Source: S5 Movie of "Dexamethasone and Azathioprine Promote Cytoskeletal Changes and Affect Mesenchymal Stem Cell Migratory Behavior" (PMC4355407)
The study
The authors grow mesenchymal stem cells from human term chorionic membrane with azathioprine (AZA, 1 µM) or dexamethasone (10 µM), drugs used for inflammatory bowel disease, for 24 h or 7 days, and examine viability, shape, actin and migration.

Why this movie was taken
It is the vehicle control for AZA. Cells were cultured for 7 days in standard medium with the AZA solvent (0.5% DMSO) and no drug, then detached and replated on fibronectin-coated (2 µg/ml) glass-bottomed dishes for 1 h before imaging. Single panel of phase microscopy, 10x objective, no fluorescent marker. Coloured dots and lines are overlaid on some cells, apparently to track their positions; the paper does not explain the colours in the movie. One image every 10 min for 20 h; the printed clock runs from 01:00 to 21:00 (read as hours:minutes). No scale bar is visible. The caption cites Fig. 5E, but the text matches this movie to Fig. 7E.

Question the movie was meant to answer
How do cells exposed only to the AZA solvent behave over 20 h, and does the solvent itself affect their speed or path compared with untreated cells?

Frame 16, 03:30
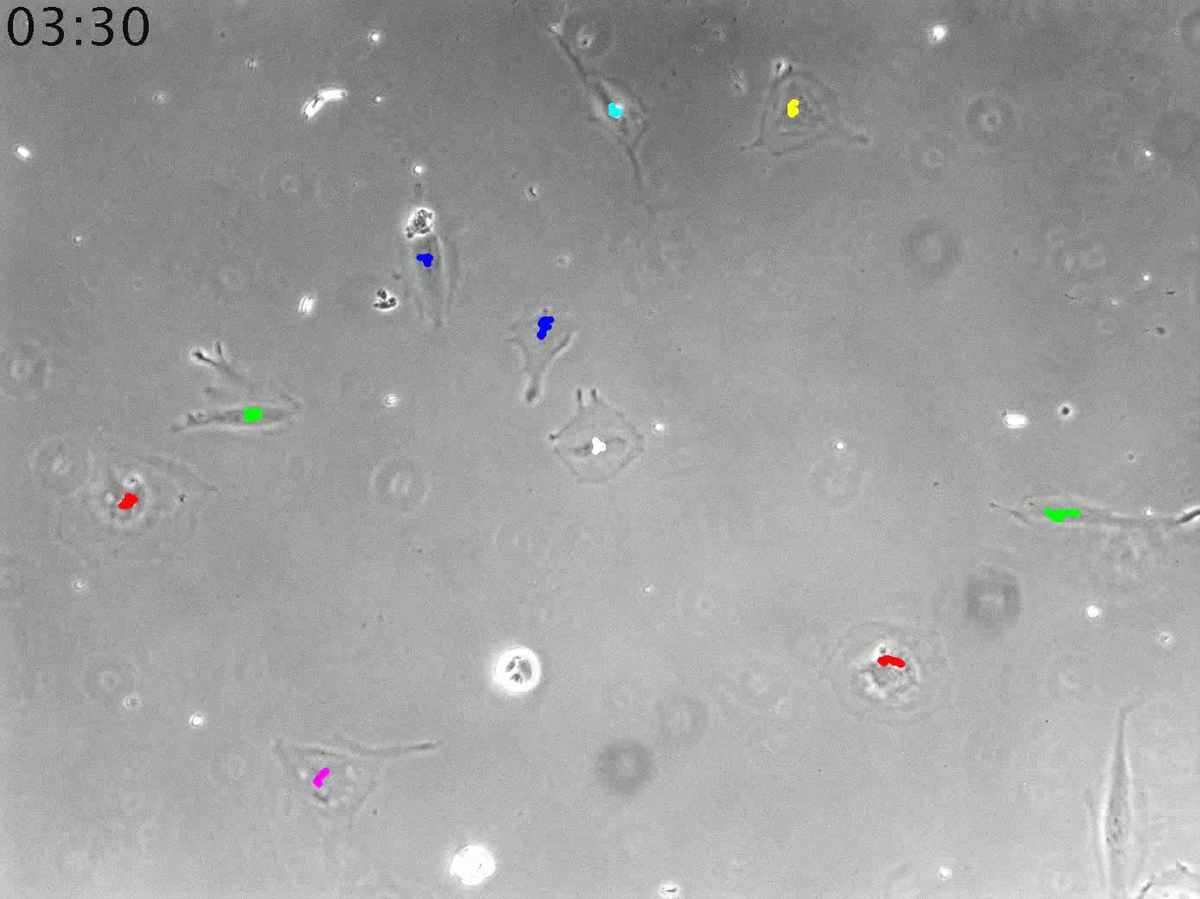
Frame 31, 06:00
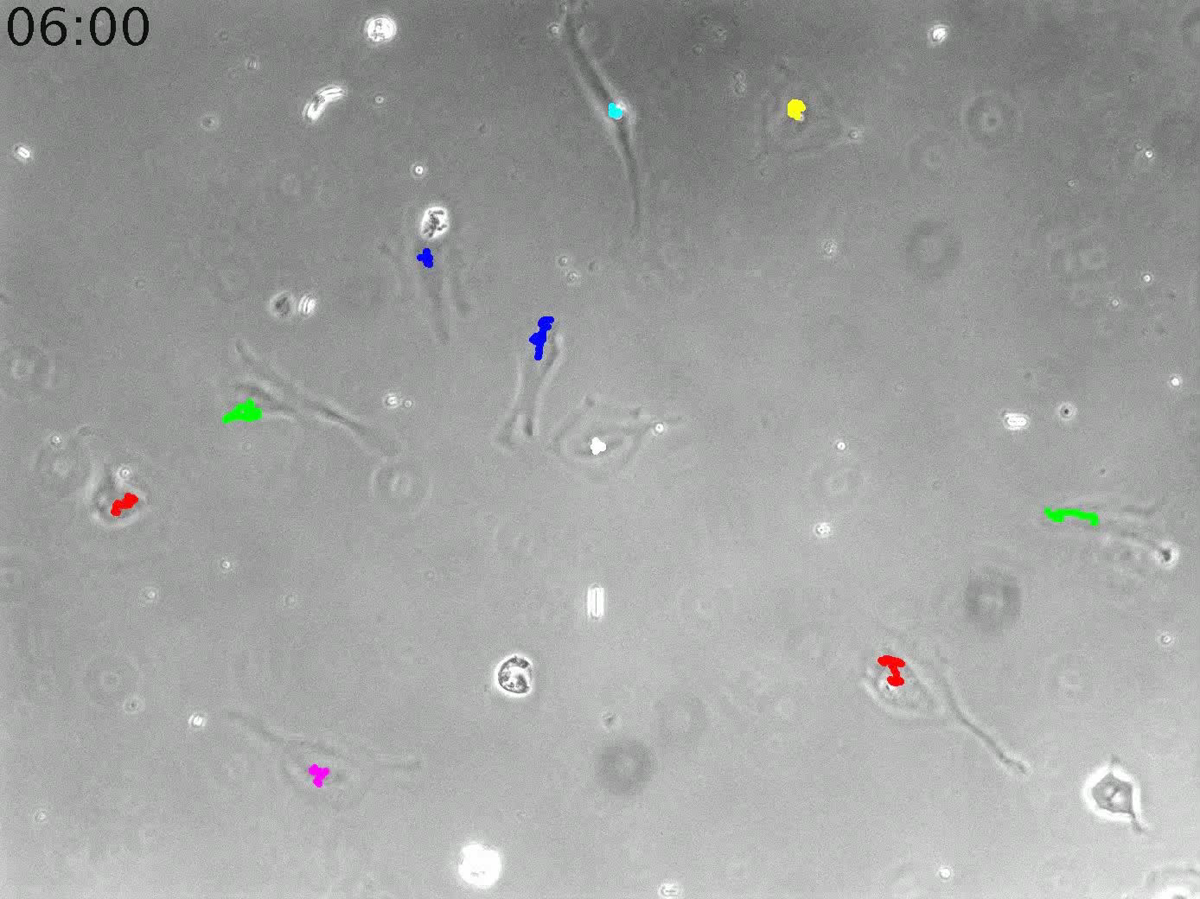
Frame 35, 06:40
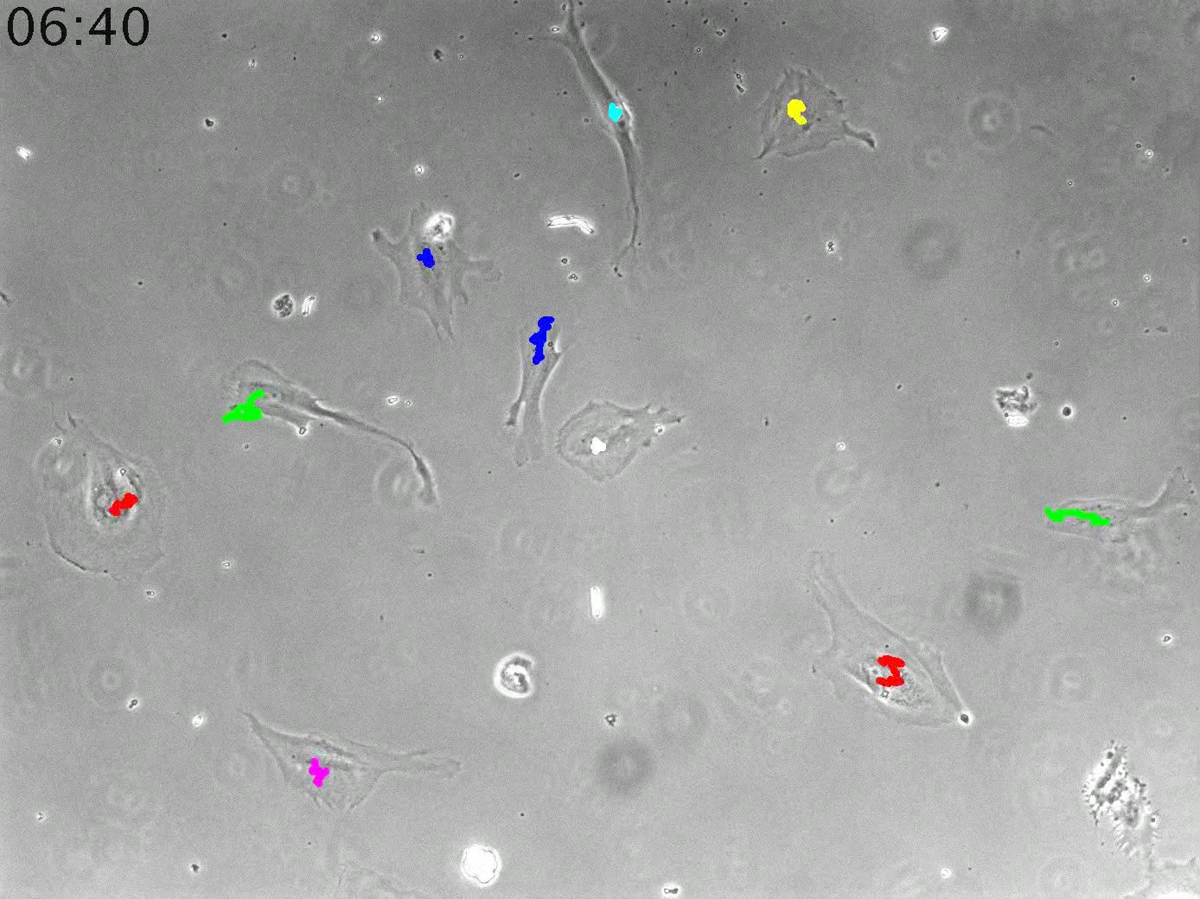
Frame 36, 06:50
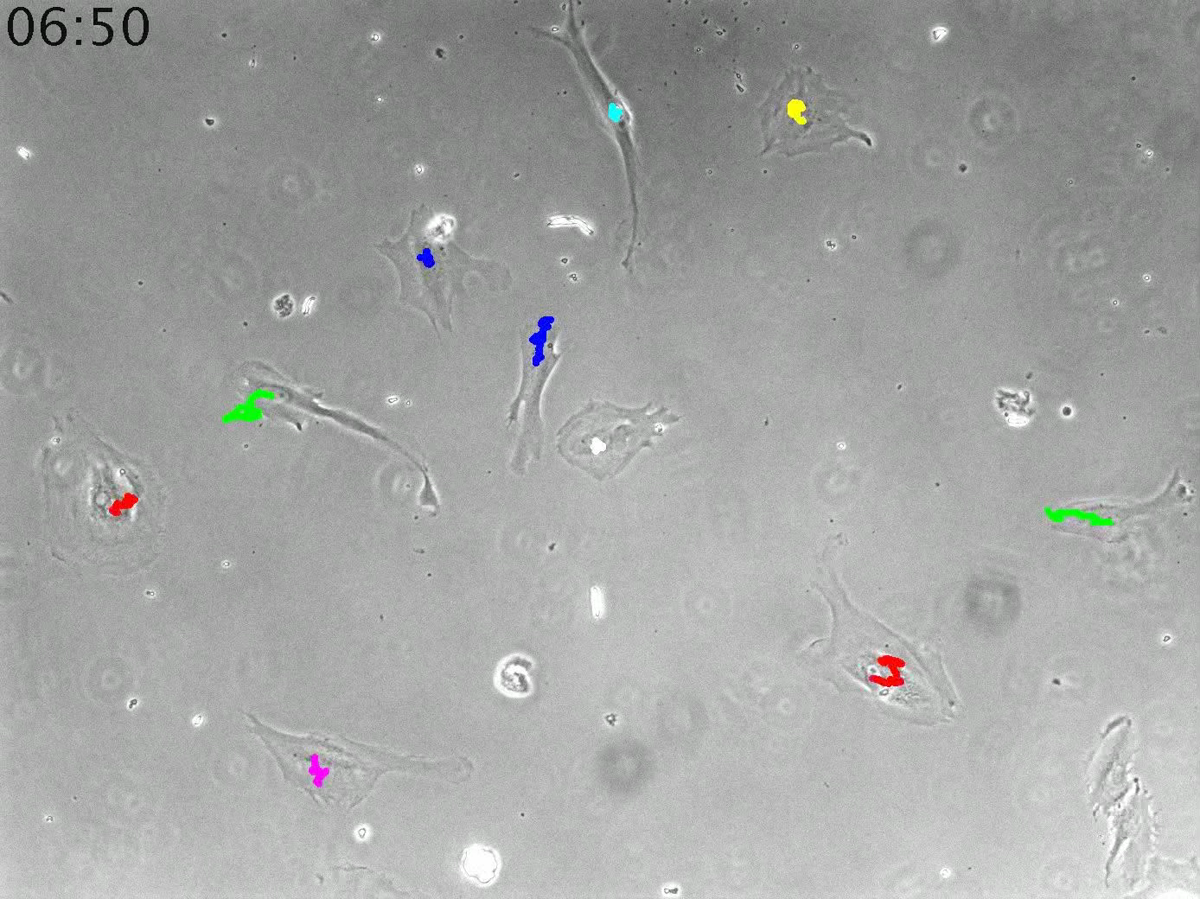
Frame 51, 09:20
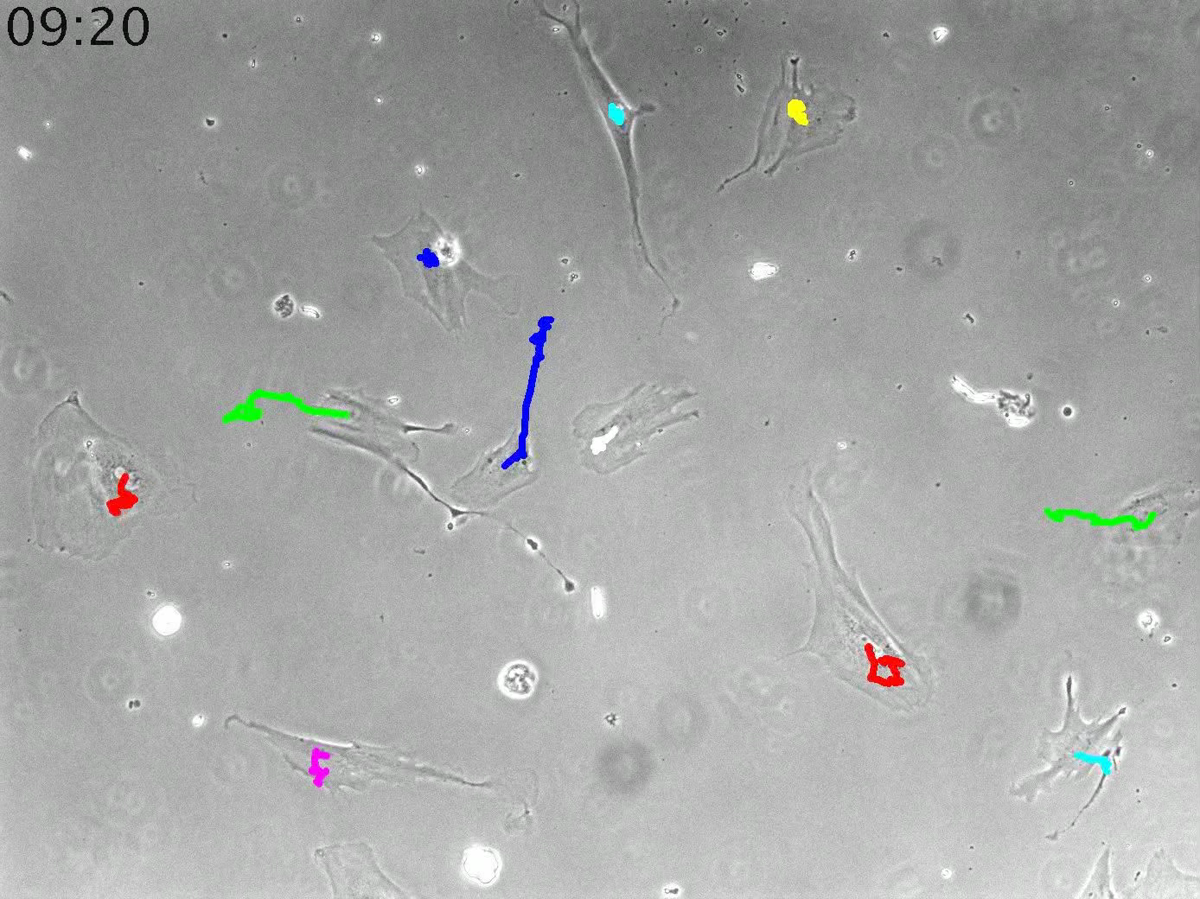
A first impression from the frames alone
A migrating cell carries a phase-bright, granular body for over 17 hours, outward and back. The notes never mention it. The body is absent from this cell at 03:10 and sits at its upper end by 03:30. From about 09:00 to 11:10 it shifts over the cell centre. It then travels with the cell to the turning point (13:30-15:50) and back (17:00-21:00), while other settled debris stays fixed. Around 13:30-14:40 it looks flatter and less round, then rounds again. It looks like a dead cell or apoptotic body that drifted in, because loose refractile bodies are present at 02:00-03:30. From other work, mesenchymal stem cells can engulf apoptotic material, so this may be capture, dorsal transport or slow engulfment. The overlaid track lies close to the body from about 11:10, so the tracked point may be the cargo rather than the nucleus. Whether the load affects the cell's late start and its reversal is a guess from one cell.

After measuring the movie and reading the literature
A crawling stem cell carries captured debris around
A stem cell picks up a bright lump, probably dead-cell debris, and carries it for about 17 hours through a turn and part of the way back; one cell in an undrugged control movie gathers and keeps such a lump too, but whether either lump is swallowed is not known.

What cannot be settled comes first. With one phase channel and no z-stack, a lump on a cell cannot be told from a lump inside it; nor can I prove that the lump is a dead cell, or that it altered the cell's path.

What is seen is clear. In the solvent-only movie a cell with a bare upper tip at frame 15 bears a granular lump there at frame 16. The lump moves to the cell centre by about frame 64, goes out with the cell and part of the way back, and is still on it 17.5 hours later. It travels up to 164 px, while settled particles move 2-4 px and late drift is under 0.5 px.

Two of the first reader's points need narrowing. The tracked dot does not consistently follow the cargo: their gap ranges from 5 to 38 px. And the early change in the lump's look is mainly refocusing, because an uncarried lump changes equally. The later flattening is partly hidden by the overlay and was not measured.

I followed four contacts in three movies. Two of four were drawn over the cell and kept: this one, and one in the untreated control S4, where a clump was pulled in and its area fell by 33% while a neighbouring clump stayed constant. A looser outline gave a smaller and overlapping fall, so the amount is uncertain. One of four, also in S4, was gone after about 20 frames. One, in S8, was a crystal-like particle held on a process and never drawn in. Three other movies showed no clear case on coarse sheets, which does not prove absence. A bright centre in S6 is a look-alike that forms without an arrival.

The best reading is capture and carriage, very likely for these two cells. Uptake is untested, and plain sticking with surface flow is about as good an account. The S4 case had neither drug nor solvent, so neither is required. Whether the load caused the reversal cannot be told; cells without visible cargo also reverse.

The source paper does not report it in the text read or in Figs 3-7 and S2. The kind of event is known: MSCs take up dying neutrophils (PMC10349065), and astrocytes gather and store corpses (PMC3312890). What remains new is a small extension: hours-long carriage by a moving chorionic MSC, in two cells.

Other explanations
1. The cell's own nucleus or rounded part: under 3%. The body arrives within one interval on a thin bare tip and separates from the tracked point by up to 38 px. A look-alike exists: in 1 S6 cell a bright centre forms gradually with no arrival.
2. Out-of-plane particle drifting past: under 2%. It follows the cell through a reversal for 17.5 h.
3. Sticking and rearward surface flow with no phagocytic programme: about 55%, a form of the best explanation. Fits the shift to the centre, trailing on return, and the S8 particle. The S4 compaction speaks mildly against it, in one cell.
4. A living rounded cell riding on the tracked cell: about 8%. It is granular from arrival and never spreads as a separate cell.
5. The load delayed or turned the cell: cannot tell, one cell. S8 tracks without visible cargo also reverse.
6. Contrast loss means digestion: rejected for f31-70, where an uncarried body changes equally.

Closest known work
Nearest for the cell type: PMC10349065 (opened). Mouse and human bone-marrow MSCs take up end-stage neutrophils, with microscopy and video, and earlier reports of MSC phagocytosis cited. Same: MSC as non-professional phagocyte. Differs: labelled targets were supplied; the passages read do not describe carriage during migration.
Nearest for the behaviour: PMC3312890 (opened). Astrocyte processes stick to free-floating corpses, gather them to the cell body and engulf whole dead cells; ingested material appears stored. Same: capture, draw-in, retention. Differs: astrocytes, which did not migrate.
PMC5712531 and PMC7612538 (abstracts only): fibroblasts and other non-professional phagocytes engulf apoptotic cells; uneven corpse load in fly macrophages. PMC4882978 and PMC4552458 (abstracts only): nanoparticle or drug loading of placental MSCs.
Left as new: hours-long carriage by a migrating chorionic MSC, shown in 2 cells, with uptake unproved.

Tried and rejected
The bright-blob census printed nothing at first; rerun, it has many false movers from overlays and cell edges and was used only for settled controls and the S8 particle. Of five guessed-position controls in a check, three (granular body, bright body, rod) were off target with ranges of 22-33 px and were discarded; debris left moved 0.5 px and the pair 1.6-4.1 px. Texture loss as digestion: rejected. The first S4 outline spilled onto cell processes and gave a weaker late fall; it was replaced by an opened mask, where one settled value (3223 px at f100) is an outlier, probably from the overlay or neighbour. Load versus speed: not attempted, too few loaded cells. Six-frame sheets of S6, S7 and S10 were supplemented by 12 more frames each.

